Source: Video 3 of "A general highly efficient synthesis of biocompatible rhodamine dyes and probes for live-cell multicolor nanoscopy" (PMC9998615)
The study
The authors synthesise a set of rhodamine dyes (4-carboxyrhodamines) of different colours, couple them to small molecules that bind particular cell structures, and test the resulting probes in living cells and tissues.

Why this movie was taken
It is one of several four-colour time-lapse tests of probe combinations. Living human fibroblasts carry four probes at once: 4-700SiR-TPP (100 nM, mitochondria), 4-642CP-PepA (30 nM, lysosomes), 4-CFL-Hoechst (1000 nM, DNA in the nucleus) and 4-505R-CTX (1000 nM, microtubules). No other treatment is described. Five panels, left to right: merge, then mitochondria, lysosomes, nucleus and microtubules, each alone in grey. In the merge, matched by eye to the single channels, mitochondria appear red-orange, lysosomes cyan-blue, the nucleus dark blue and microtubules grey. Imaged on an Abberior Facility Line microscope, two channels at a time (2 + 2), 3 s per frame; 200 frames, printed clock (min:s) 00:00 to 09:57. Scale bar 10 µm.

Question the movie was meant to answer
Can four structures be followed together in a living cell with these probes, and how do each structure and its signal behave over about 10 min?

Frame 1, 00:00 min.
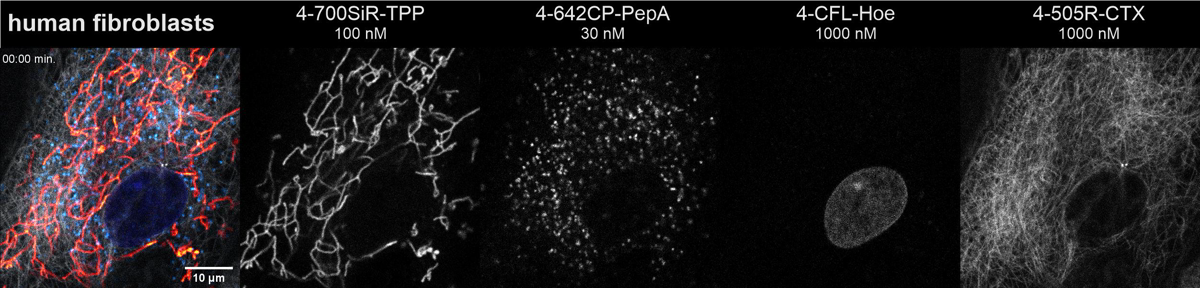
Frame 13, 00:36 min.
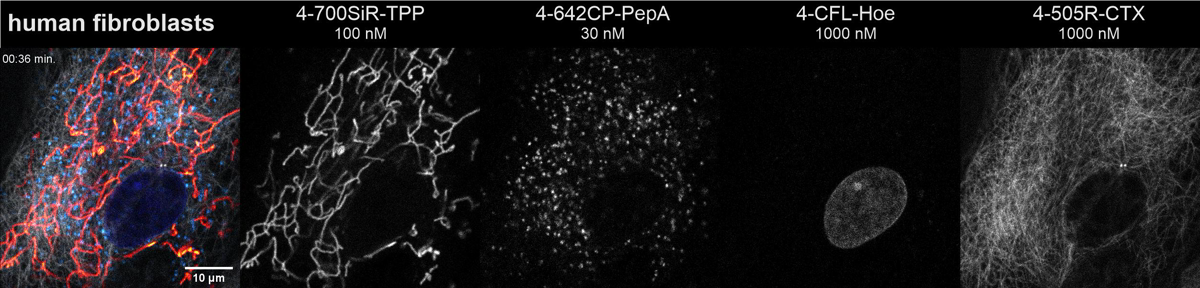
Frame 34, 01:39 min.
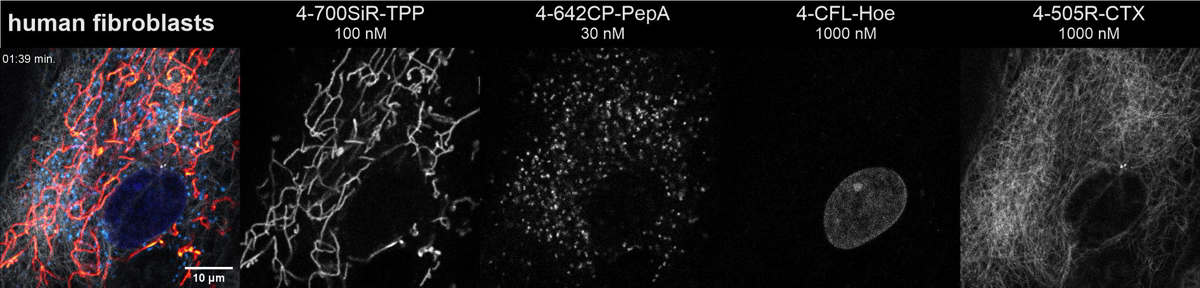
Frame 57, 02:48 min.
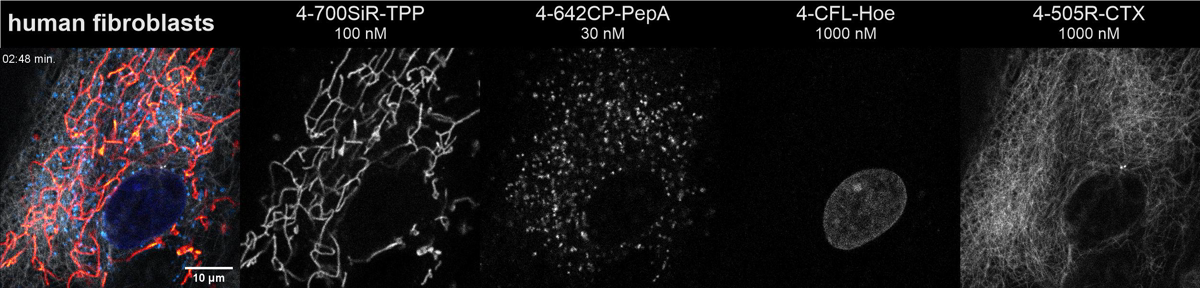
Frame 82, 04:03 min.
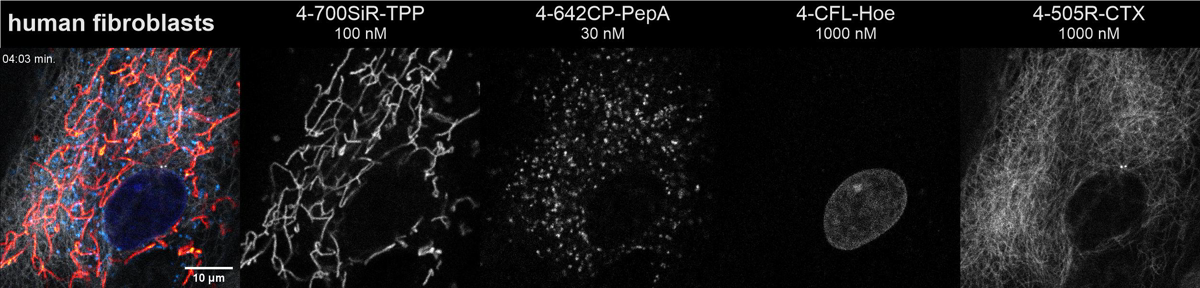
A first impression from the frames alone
Lysosomes gather on a dense microtubule patch several micrometres from the centrioles, not at them. Seen: throughout the movie the loose PepA group coincides with a brighter CTX patch, roughly 8–10 µm from the two presumed centrioles by the scale bar, while the zone next to the centrioles holds few lysosomes and few mitochondria. Known: dynein brings lysosomes toward microtubule minus ends, and the Golgi can also anchor minus ends. Inference: the patch may be a non-centrosomal minus-end hub (Golgi, or taxane-promoted), or the near-centrosome zone may be occupied by an unlabelled organelle such as the Golgi that keeps both cargoes out.

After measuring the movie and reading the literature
Lysosomes cluster away from, not at, the centrioles
In one of one cell that could be tested, lysosomes are modestly denser in a microtubule-rich area about 10 µm from the centrioles than beside them, but the area beside the centrioles is no emptier than most of the nuclear rim, and no available test shows whether the rich area organises microtubules.

The cause cannot be tested here: there is no Golgi, minus-end or growing-end marker, no z-stack, and only one cell with a usable centriole pair. The claim below is 1 of 1 cell.

What is seen is partly what the first reader described. Two bright CTX dots at the upper nuclear edge are the strongest puncta, stay put for 10 min and have radially arranged microtubules around them; the authors' Fig. 5c shows a centrosome with a CTX probe. Above them, lysosome density rises from 0.19 to 0.23 to 0.28 spots/µm² at <4, 4–8 and 8–13 µm, and PepA doubles to a peak about 10 µm out. CTX is about 1.45 times brighter there than in the gap. The order lasts the whole movie and is not crosstalk.

Other parts fail. The centriole sector of the nuclear rim (0.19) lies within the range of the other sectors (0.17–0.24), so it is no special void. Spot density in the patch (0.267) matches a left-side region (0.263). The brightest CTX area lies 27 µm away with ordinary lysosome density. 'Gather' is not supported: drift to the patch is 0.6±0.5 nm/s. Drift relative to the centrioles is −1.8±0.4 nm/s, slightly outward and close in size to nuclear drift. The test recovers a 5 nm/s flow but would miss rare fast runs.

A minus-end hub is unresolved. Radial alignment is high on one side of the patch (0.33), but 13% of windows elsewhere match it, and in this windowed form even the centrioles barely stand out. Density of lysosomes follows mitochondrial signal better than CTX (0.71 against 0.53), as a thicker or organelle-rich region would predict. Against this, a lysosome–CTX partial correlation of 0.31–0.50 survives controls, and thickness was not measured.

Other movies do not help. The offset cannot be tested in them. The coarse correlation is 0.43 in Movie 1 and 0.12 in Movie 2 before controls, and 0.10–0.37 and 0.34–0.42 after. The slightly low rim is absent around 4 of 4 other nuclei, which counts against calling the arrangement general.

The paper uses the movie as a labelling demonstration and says nothing of lysosome position in what I read. Nearest is PMC11853475, which draws lysosomes outside a pericentriolar membrane zone; PMC4930482 describes the quiet perinuclear cloud. What remains new is one measured offset in one cell. I judge ordinary perinuclear organisation likely (about 0.6), perhaps shaped by an unseen Golgi. Low interest.

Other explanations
1. Golgi or another unlabelled organelle in the 0–8 µm zone keeps lysosomes partly out. FOR: a dimmer, fine-meshed, roughly round area between centrioles and patch; layering described for fibroblast-like cells. AGAINST: lysosomes still occupy it at 0.19–0.23/µm²; no Golgi marker. About 0.35 as a contributing factor, compatible with the best explanation.
2. Non-centrosomal minus-end hub at the patch. FOR: residual lysosome–CTX correlation; patch radiality reaches 0.28–0.33 at its right side, above the field 95th percentile of single points (0.25). AGAINST: compared fairly by 3-µm windows, 13% of windows elsewhere are as high as the patch (0.33; 95th percentile 0.41), and the patch centre is only 0.10–0.20; no net lysosome flow. The window test is weak: even the centrioles (0.43) barely pass it. Unresolved, about 0.08.
3. Taxane effect of 1 µM 4-505R-CTX (SubG1 EC50 28 nM, HeLa 24 h). FOR: dose far above that. AGAINST: a centriolar aster persists. Movie 1 (30 nM of another dye) is not a clean control. Untested, about 0.1 for a contribution.
4. CTX–PepA crosstalk, as both share line step 2. Rejected: r=−0.13, and no PepA floor excess at the CTX maximum (4.8 vs 5.3). About 0.02.

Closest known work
PMC11853475 (opened at passages; review) is nearest: its Fig. 1 legend says that in uninfected fibroblast-like cells a pericentriolar zone (linker compartments, recycling endosomes) is surrounded by TGN/sorting endosomes and then by a more peripheral perinuclear region with late endosomes and lysosomes. Same: lysosomes outside a central zone. Differs: a scheme; no CTX patch or distances. Left as new: only a measured roughly 10 µm offset coinciding with bright CTX, in one cell.
PMC4930482 (opened at passages): slow late endosome/lysosome cloud near the MTOC, held by ER RNF26. Differs: no centriole-resolved offset.
PMC6698575 (opened at passages): 3T3 fibroblasts have non-centrosomal foci of microtubule growth, mostly near the margin and little overlapping Golgi. Differs: no lysosomes.
PMC9782006 (opened at passages): kidney cells with two MTOCs or a wide central Golgi area. Differs: no lysosomes.
PMC3203190 (opened at passages): lysosomes and Golgi bundle round the MTOC and disperse when centrosomal microtubules are lost. Differs: perturbation, not an offset.

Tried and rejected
Special pericentriolar void: rejected against other rim sectors. Radial focus at the patch: inconclusive – high at one side but matched by 13% of windows elsewhere, and the test is weak. Net flow to the patch: none; the test recovers 5 nm/s uniform flow but misses rare fast runs. Crosstalk, repeated frames, gross bleaching: rejected. Low lysosome rim as a general feature: not seen around 4 of 4 other nuclei. 'Patch is just thicker': compatible, not proven. Fine-scale lysosome enrichment on bright microtubules: none (0.97 of local mean).

